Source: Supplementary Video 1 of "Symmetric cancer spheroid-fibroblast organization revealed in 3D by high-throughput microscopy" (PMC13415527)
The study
The authors grow one tumour spheroid per round-bottom, ultra-low-attachment well, add fibroblasts, and film the co-cultures from below in an incubator-housed wide-field microscope. A Tetrapod phase mask in the objective makes the shape of a fluorescent cell's image depend on its depth, so depth can be estimated without a z-stack.

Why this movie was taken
It follows single cells, using few fibroblasts (about 10 added per well). The spheroid is made of FaDu cells (human hypopharyngeal carcinoma; about 1000 seeded, 24 h before the fibroblasts), unlabelled and seen in bright-field (grey). The fibroblasts are mouse 3T3 cells expressing a green fluorescent protein (green, Tetrapod channel). Out-of-focus cells can look stretched or doubled because of the mask; this is optical. Focus depth is constant. No drug is mentioned. One panel; the printed clock runs from 0 to 46 h over 35 frames. Scale bar 100 µm. A white box added by the authors marks one fibroblast in some frames.

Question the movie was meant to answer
Where are individual fibroblasts relative to the spheroid over time, and do their position and image shape change?

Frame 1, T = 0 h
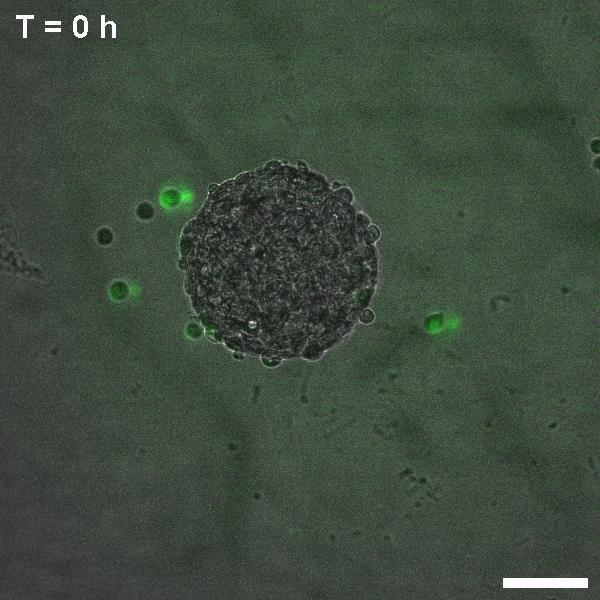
This co-culture is a small model of tumour and stroma. About a day after seeding, the FaDu carcinoma cells have held together, as epithelial cells do largely through cadherin junctions, to form one compact spheroid roughly 230 µm across. Individual outlines are lost in its dense interior, while a few round cells bulge from the rim, probably loosely attached, dividing or dying.

The 3T3 fibroblasts normally spread and crawl by integrin adhesion, but the ultra-low-attachment well gives them little to grip. The spheroid, with its cell surfaces and any matrix it has deposited, is the most likely anchorage. Gravity on the curved floor can also gather cells toward it, so approach alone would not prove directed migration. The experiment asks whether each fibroblast reaches the tumour, stays on its surface or changes depth.

At 0 h the fibroblasts are still rounded and unspread, as expected soon after addition. Of four clear GFP-expressing cells, one abuts the spheroid margin, one lies about 20 µm away, and two remain some 65–70 µm off on opposite sides. A faint signal at another edge may be a fifth. Their paired spots are the mask's doubling, not division. Nearby unlabelled round cells could be non-expressing fibroblasts or stray FaDu cells. None has visibly invaded.

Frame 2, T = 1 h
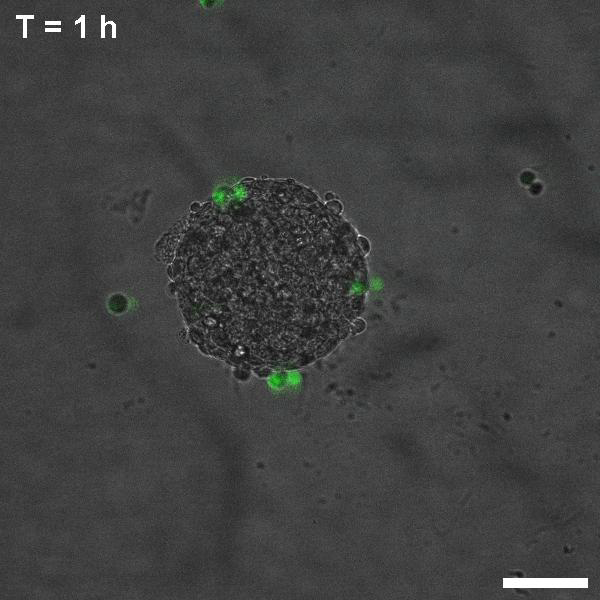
Fibroblasts have reached the tumour surface within the first hour, probably carried there more than crawling. Three bright GFP-expressing cells now sit at or overlap the spheroid margin, at widely separated points. With an hour between frames and cells this sparse, I cannot match each one to its starting cell.

Passive gathering is the likeliest driver: an outlying pair of round cells came roughly 70 µm closer across the floor, and a granular clump now lies against the tumour's rim. Settling down the curved floor or medium flow could do this, whereas 3T3 cells usually crawl only tens of micrometres per hour. The spheroid itself hardly moved; its apparent shift is shared with the floor pattern and debris. The one fibroblast still detached beside it also stayed almost in place, so cells were not all swept in at the same speed. Another GFP-expressing cell appears at the edge of the field, well over 300 µm from the spheroid's centre.

The arrivals remain rounded, so contact is clear but firm adhesion is not. Their more evenly split images suggest altered depth. A faint signal over the spheroid could be a fibroblast above, below or inside it; this does not show invasion.

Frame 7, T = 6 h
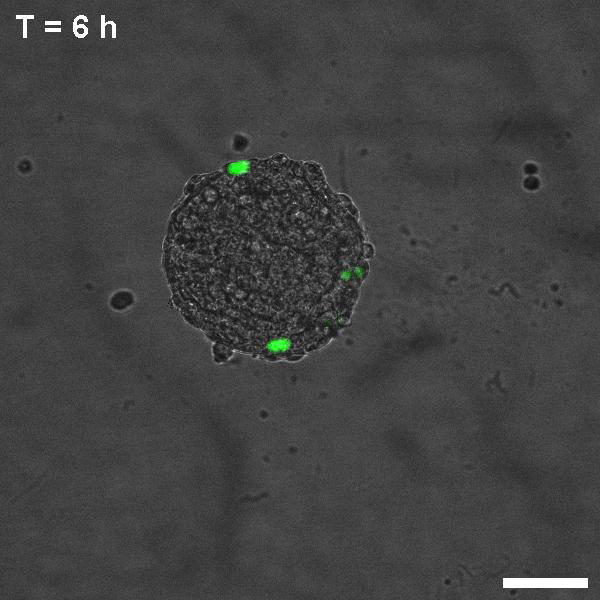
The fibroblasts now divide into two groups, those held by the tumour and those without anchorage. Three stay with the spheroid through its drifts, so adhesion is now likely. The one that lay just outside the rim at 1 h sits within the outline from 2 h on. Another stays inside the outline until 4 h, then moves about 25–30 µm to the rim by 5 h. Both images merge into a bright single spot by 6 h, so these cells are nearer focal depth; the third remains split, though more narrowly. Moving outward while coming into focus fits travel around the curved surface better than invasion, although spheroid settling or rolling could contribute.

Two unattached fibroblasts, one newly arrived beside the tumour, lose their GFP signal while their round bodies remain visible. Lost viability with GFP leakage, perhaps from anchorage deprivation (anoikis), is plausible, but defocus could also dim them.

The granular clump noted at 1 h was gone from the rim by 2 h, so it had not bound firmly.

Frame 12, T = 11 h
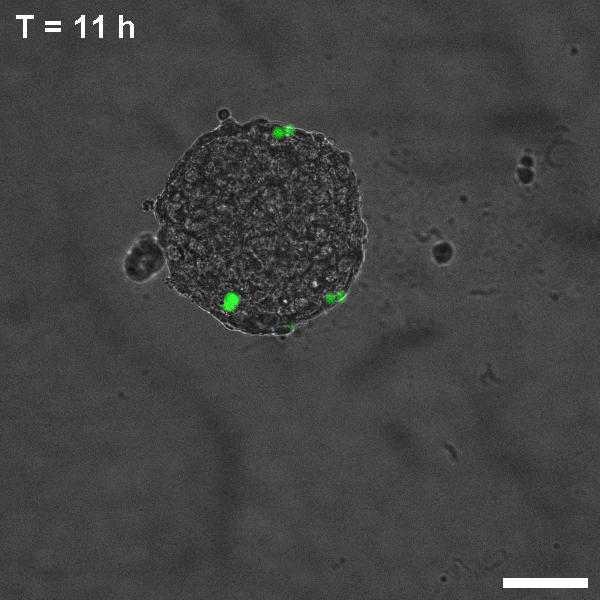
The tumour is turning as one body and carrying its fibroblasts with it. All four GFP-expressing cells, including the faint one, shift about 30° the same way around the spheroid's centre in five hours and keep nearly constant spacing; small bumps on the FaDu rim turn by a similar amount. This strengthens the case for adhesion and argues against each fibroblast crawling independently. Medium currents or rolling on the non-adhesive floor could turn the spheroid; collective cell motility, known in some epithelial spheroids, is another possibility.

The fibroblasts also change depth differently. One image splits again, another narrows, and a third reorients as its cell appears slightly farther inside the rim, suggesting that it crossed focus. A slight tilt of the spheroid could explain this without invasion. Rolling therefore deserves more weight than I gave it at 6 h.

A mottled, unlabelled clump beside the rim at 11 h suggests that passive gathering continues, but its attachment is unproven.

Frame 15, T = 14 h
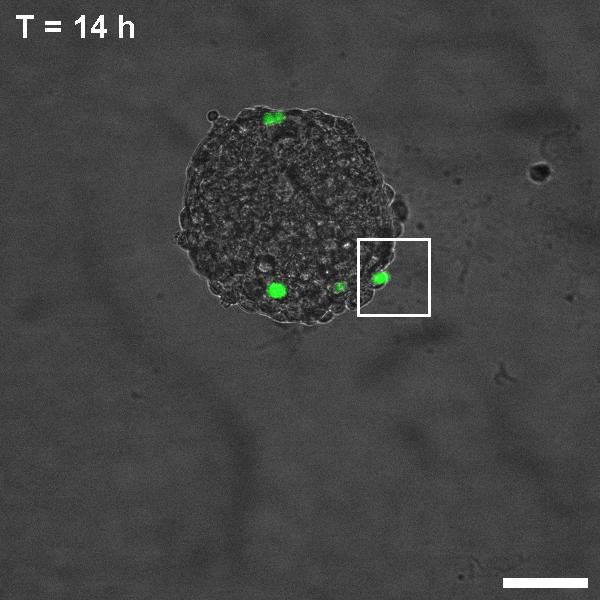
The spheroid now turns back instead of spinning steadily. Its FaDu rim features and all four fibroblasts swing about 15–20° by 12 h in the direction opposite to the earlier 30° turn, slip partly the other way by 13 h, and by 14 h end roughly 10–20° back from where they stood at 11 h. Such stop-and-reverse motion favours passive rolling over collective motility, and the fibroblasts ride along, so they are still held.

Depth changes with this motion. The boxed fibroblast sharpens from a dim split image to a bright compact one on the rim, so it lies nearer focus; the one across the spheroid merges, splits and partly merges again, a reversal that tilting explains better than invasion. The faint fibroblast moves roughly 15–20 µm inside the outline. Tilt is likely, but neighbouring FaDu cells also bulge outward, and entry cannot be excluded.

By 14 h the rim is scalloped, perhaps as surface cells round up, proliferate or loosen. Meanwhile an unlabelled round cell reaches the rim, while the mottled clump has gone: contact does not guarantee attachment.

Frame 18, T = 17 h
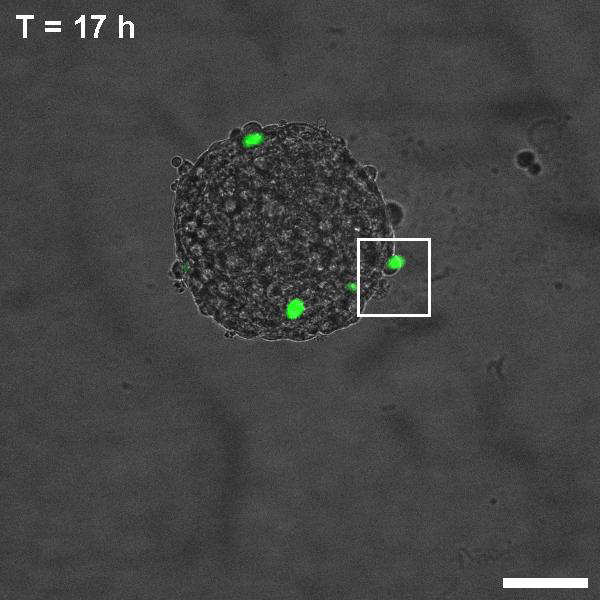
The boxed fibroblast travels along the tumour's edge in these hours, mostly because the tumour carries it. FaDu features and the established GFP-expressing cells turn roughly 10–15° by 15 h, slip back a little by 16 h and turn forward again by 17 h, so rocking on the non-adhesive floor explains most of the path. Some may be its own: the gap to its smaller, fainter neighbour widens from about 47 to 58 µm, and it moves from on the rim to about 5 µm beyond it. Slow crawling over the surface or a tilt could do that. The fibroblast across the spheroid splits and dims during the backswing, then merges brightly, tying its depth change to tilting.

Entry now looks less likely for the small faint neighbour: its distance from the spheroid's centre barely changes. The boxed fibroblast straddles the outside of the rim beside a round body, either its own cell body or a bulging FaDu cell, so it is still at the surface.

From 15 h a fifth, weak signal rocks along on the far rim beside a round cell. It is probably a fibroblast tilted into view, though autofluorescence from a dying cell is possible. The scalloping noted at 14 h has largely smoothed, so it partly reflected which surface cells faced the rim rather than lasting loosening.

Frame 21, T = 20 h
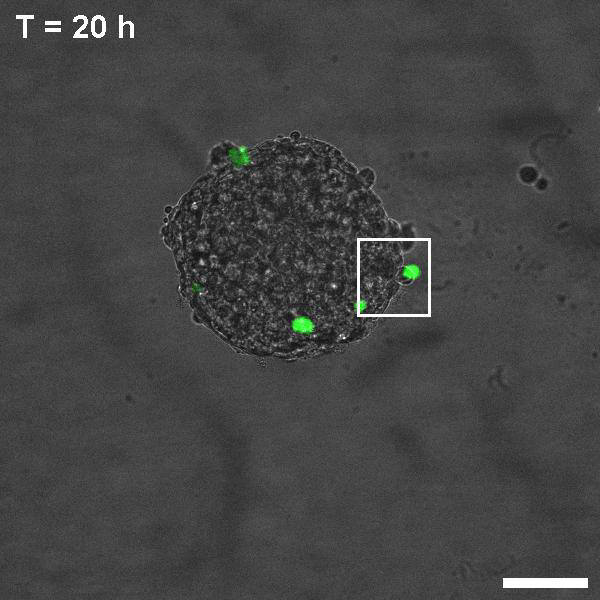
The spheroid's rocking has quietened and it stays almost in place on the floor, yet the boxed fibroblast shifts slightly over it. Its spacing to the smaller neighbour widens from about 58 to 70 µm, and its distance from the tumour's centre grows by about 11 µm while the other GFP signals and the rim turn only a few degrees. Since 14 h it has moved roughly 15–20 µm more than the turning tumour would carry it. Slow crawling along the surface is plausible; tilt could contribute. Nothing shows entry, because the cell moves outward. At about 260 µm across, against 230 µm at the start, the tumour has probably grown by FaDu proliferation, although tilt and flattening also affect its outline.

The fibroblast across the spheroid changes shape most: its image splits at 18 h, becomes one broad, dim spot outside the rim at 19 h, and is patchy beside bulging round cells by 20 h. The re-merging argues against division. Depth change is likeliest; blebbing or early death is possible.

The boxed fibroblast remains bright, compact and outside the rim. Its GFP fills a round outline at 19 h but sits beside one at 20 h, so whose body that is remains unresolved. An unlabelled body beside it at 19 h has gone by 20 h, another contact without lasting attachment.

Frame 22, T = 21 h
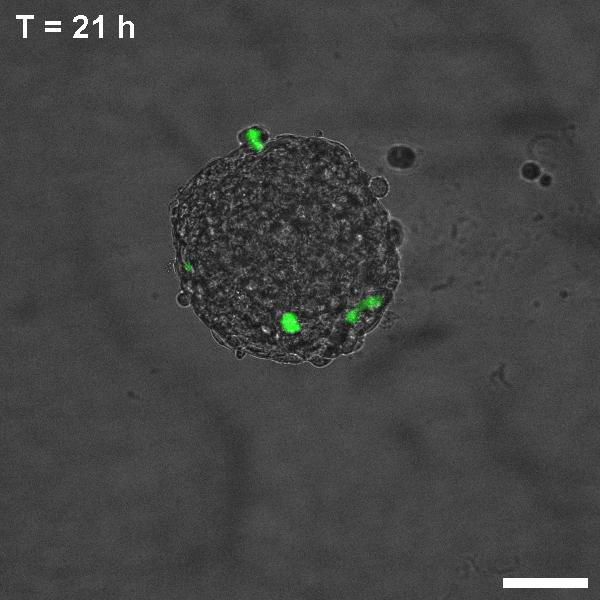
The spheroid rocks again, and the boxed fibroblast clearly does not simply ride along. Most GFP signals and FaDu rim bumps turn roughly 10° the same way, whereas the boxed cell's bright signal disappears from outside the rim together with the round body beside it, and the nearest candidate is about 30 µm farther inward, within the outline. If this is the same cell, it lies some 40 µm from where the turn alone would put it, while its neighbours lie close to their expected places. A tilt of the whole tumour therefore explains this poorly; the cell more probably moved, slipped or was rolled over or under the surface. Entry is possible, but a projected position inside the outline cannot prove it, and one hour is short for invasion.

The new signal has two bridged lobes. The inner lobe sits where the smaller neighbour should be after the turn, and the lobes do not lie along the direction in which the mask split earlier images, so two neighbouring cells are likelier than one split by defocus. Division is not established.

The fibroblast across the spheroid is brighter and elongated almost perpendicular to the mask's earlier split direction, suggesting that it now lies on the other side of focus. Its recovered signal weakens my early-death suggestion at 20 h.

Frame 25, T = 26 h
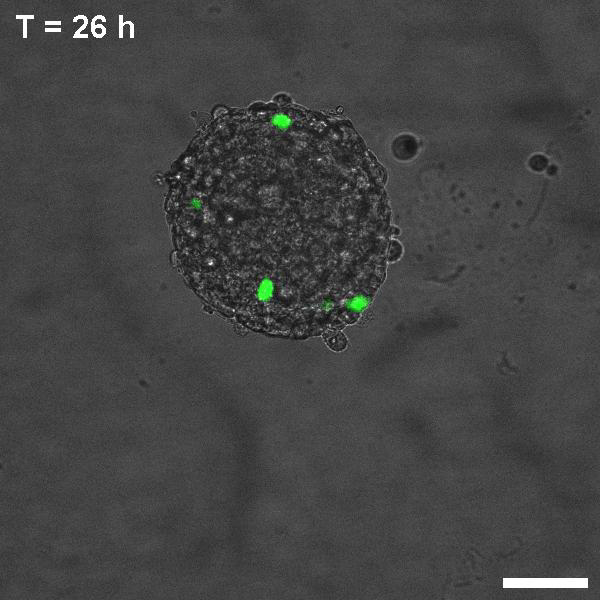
The spheroid is rolling again with its fibroblasts still held: GFP signals and FaDu rim bumps advance, slip back slightly by 24 h, then end roughly 15–20° ahead. Meanwhile, the fibroblast across from the boxed one and the faint fifth cell on the far rim each move about 15–20 µm inward in projection, while the boxed side shifts outward. Opposite movements on opposite sides fit tilting better than simultaneous invasion, though entry remains possible.

The fibroblast across splits into two spots at 22 h, then merges into one compact spot by 24 h, so it has moved nearer focal depth. Round unlabelled bodies remain outside it, so the bulge that seemed to hold its GFP is probably a neighbouring FaDu cell.

The bridged pair persists until 24 h, then becomes a bright compact cell at the rim and a separate dim spot. This favours the boxed fibroblast beside its smaller neighbour. Its return to the rim argues against lasting entry, but the gap between the two is only about 35 µm, half that at 20 h. The boxed cell has therefore not simply swung back to its former place, and some movement of its own over the surface remains likely.

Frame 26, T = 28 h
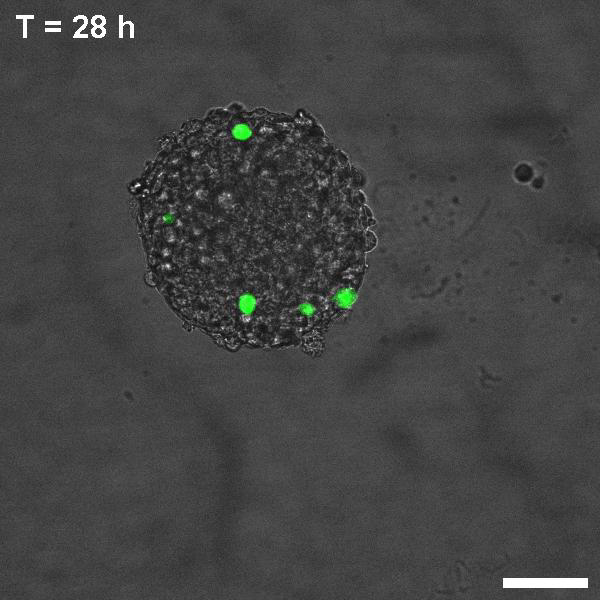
The tumour turns back about 5–10° and its fibroblasts remain held. Four GFP signals and a bulging FaDu rim cell keep roughly matching angles, and the fibroblasts stay near their previous distances from the centre, so none shows clear entry. The tumour also shifts about 17 µm past the debris on the well floor; the rest of its apparent drift is shared with that debris.

The smaller neighbour brightens strongly and sits about 10 µm farther from the boxed fibroblast in projection. A tilt bringing it nearer focus is likelier than GFP induction, although slight crawling is possible. The boxed fibroblast's image becomes broader and mottled, suggesting its depth changed too.

A smooth FaDu-like bulge below this pair is replaced by a granular, ragged body: possibly apoptotic blebbing, or a different clump rolled into view. An unlabelled round cell beside the tumour has gone; a dark dome on the nearby rim could be that cell, but its attachment is unproven.

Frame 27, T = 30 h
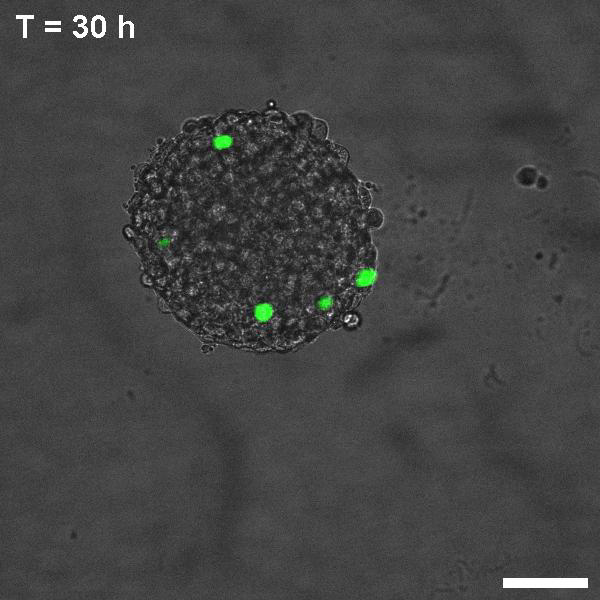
The spheroid keeps rotating with its fibroblasts still held on it. All five GFP signals turn about 11–15° the same way around its centre, and a bulging FaDu rim cell turns by a similar amount. Distances from the centre change by only a few micrometres, so no fibroblast shows clear entry.

One spacing does change: the boxed fibroblast is about 10 µm farther from its smaller neighbour, which keeps its distance from the next fibroblast along. This second successive widening makes slow crawling by the boxed cell a little more plausible, though tilt remains a good explanation because image shapes also change. The boxed cell's mottled image becomes a compact oval, while another oval becomes round, probably nearer focus.

The ragged body noted at 28 h is no longer seen; a smaller, refractile round one sits roughly where rotation would bring it. It could be the same cell condensing as it dies, or a different rounded cell. Fresh bulges elsewhere on the rim may be FaDu cells rounding up or rolling into view.

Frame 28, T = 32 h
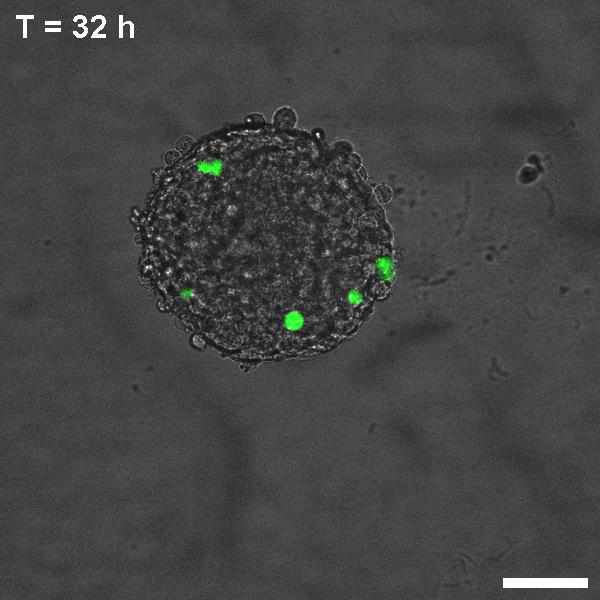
The tumour rolls further on the non-adhesive floor and its fibroblasts stay held. All five GFP signals turn the same way, mostly 10–18°, as do bulging FaDu rim cells, while the spheroid shifts about 20 µm past floor debris. Distances from its centre change by only about 6 µm or less, so none shows clear entry.

The boxed fibroblast and its smaller neighbour come about 8 µm closer, reversing most of the widening noted at 30 h; this weakens my crawling suggestion and favours tilt. The faint fibroblast turns most, about 24°, which could be tilt at a different depth or slow crawling. The boxed fibroblast's image becomes mottled and the one across becomes wedge-shaped, so both probably changed depth.

The refractile body seen at 30 h is gone from the rim, either shed or rolled from view. The spheroid is about 290 µm across, against 260 µm at 20 h, consistent with continued FaDu proliferation. Prominent round cells on its rim could be dividing or loosely attached.

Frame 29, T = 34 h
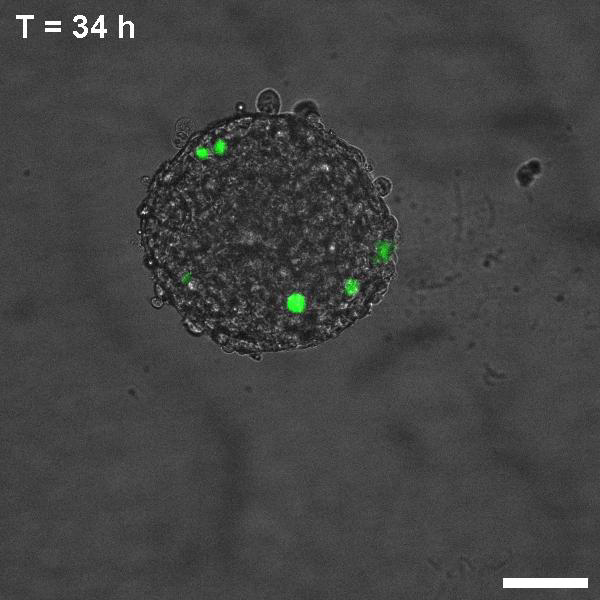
The spheroid has nearly stopped turning and now probably tilts instead, with its fibroblasts still held. Most GFP signals change angle by only about 2–4°, as several FaDu rim cells keep their places. The outline shifts about 12 µm while most fibroblasts travel 17–21 µm the same way. The fibroblast across from the boxed one thus sits slightly farther out and the bright round one slightly farther in, as tilting would produce without invasion.

The fibroblast across resolves into two spots about 22 µm apart. Because it split and re-merged before, defocus is likelier than division, though this frame alone cannot exclude division. The boxed fibroblast dims and spreads, and the faint one's image reorients, so both probably changed depth.

The smaller neighbour lags, ending about 9 µm farther from the boxed fibroblast and 9 µm nearer the bright round one. Slow crawling is possible, but the spacing has already reversed once, so a depth difference during tilt still fits. The tumour's size is unchanged.

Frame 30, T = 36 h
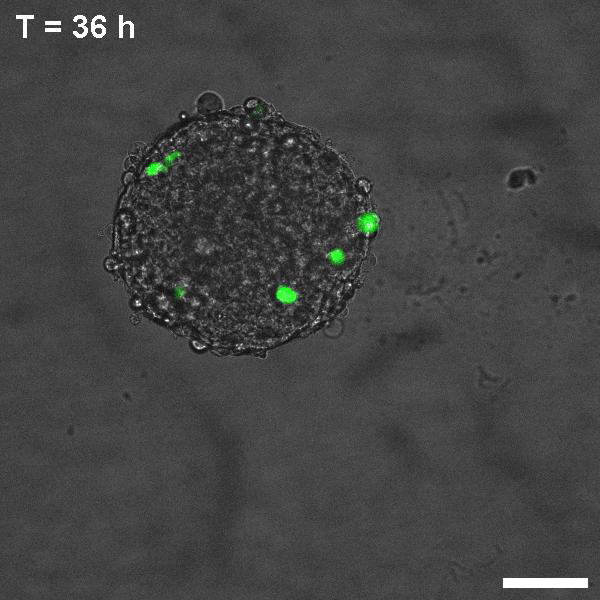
The tumour is turning again after its pause and still carries its fibroblasts. All five established GFP signals turn about 14–20° the same way around its centre, as do a large round rim cell and the ragged body beside it, while the spheroid moves roughly 25 µm past floor debris.

Projection shifts remain compatible with tilt: the boxed fibroblast sits about 10 µm farther out, now bright and round on the rim, while the faint one opposite is slightly farther in. The smaller neighbour's approach to the bright fibroblast at 34 h has mostly reversed, which weakens crawling.

The fibroblast across now forms two unequal, elongated, bridged lobes. The line joining them has turned by about as much as the tumour, whereas doubling by the mask should keep a fixed direction. A real two-part shape is therefore at least as likely as defocus: a spreading cell, two daughters or two overlapping cells.

A sixth, very weak signal appears about where rotation would bring the dark rim dome. That body may be a dim or defocused fibroblast, perhaps one whose GFP faded earlier, or an autofluorescent dying cell.

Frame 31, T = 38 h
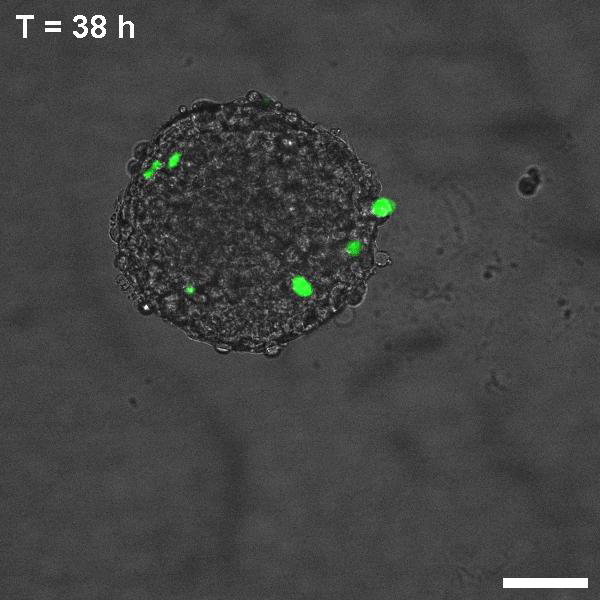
The fibroblast across from the boxed one now looks more like two bodies than one defocused cell. A clear gap of dark tumour separates its pieces, which lie about 28 µm apart, against 24 µm at 36 h. Each has its own shape, the outer split into two lobes and the inner a compact oval, whereas a single cell at one depth should give one such pattern; both pieces are also elongated in a direction that the mask's earlier clean splits did not show. Division is now a stronger possibility than I allowed at 34 h, and its timing would suit 3T3 cells, but two fibroblasts long overlapping, or fragmentation at death, would look similar.

The tumour turns only about 3–7° and carries all its fibroblasts with it. The boxed fibroblast and its smaller neighbour shift about 12 µm outward together and keep nearly the same spacing, which suggests tilt. The boxed cell now bulges beyond the rim, confirming it is still at the surface. The large round rim cell is no longer distinct, either shed or rolled from view, and the sixth signal has weakened, so its identity stays open.

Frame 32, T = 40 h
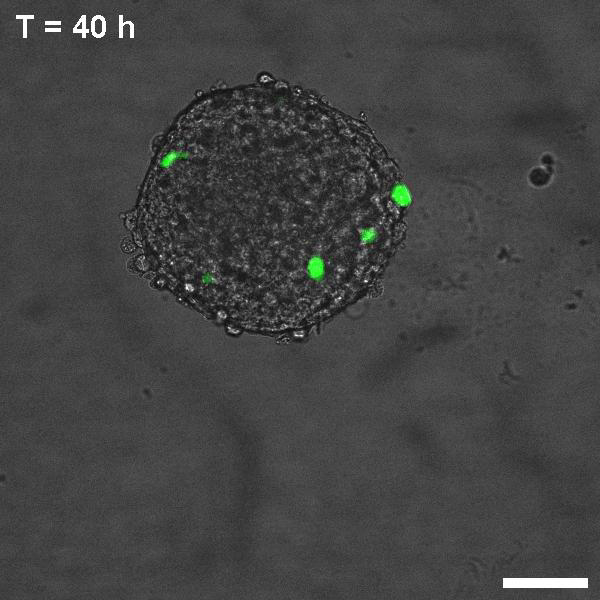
The tumour tilts or rolls more than it spins. Most GFP signals turn only about 1–4° around its centre, yet their distances from it change in opposite ways on opposite sides: the boxed fibroblast and the two nearest it sit about 5–10 µm farther in, while the one across and the faint one sit about 6–10 µm farther out. A tilt of the whole tumour explains that pattern better than invasion, and the boxed cell remains at the rim. The faint one also dims, probably because its depth changed. Fresh rounded cells, probably FaDu, appear along the far margin as different surface comes into profile.

The two-body reading of the fibroblast across is now less secure. Its separated pieces rejoin into one bent signal, a bright outer body with a dimmer inner tail, about 35 µm long. One fibroblast stretching over the tumour surface, or returning toward focus, explains this as well as division; two overlapping cells at different depths remain possible.

The sixth signal is barely detectable, so its identity stays unresolved.

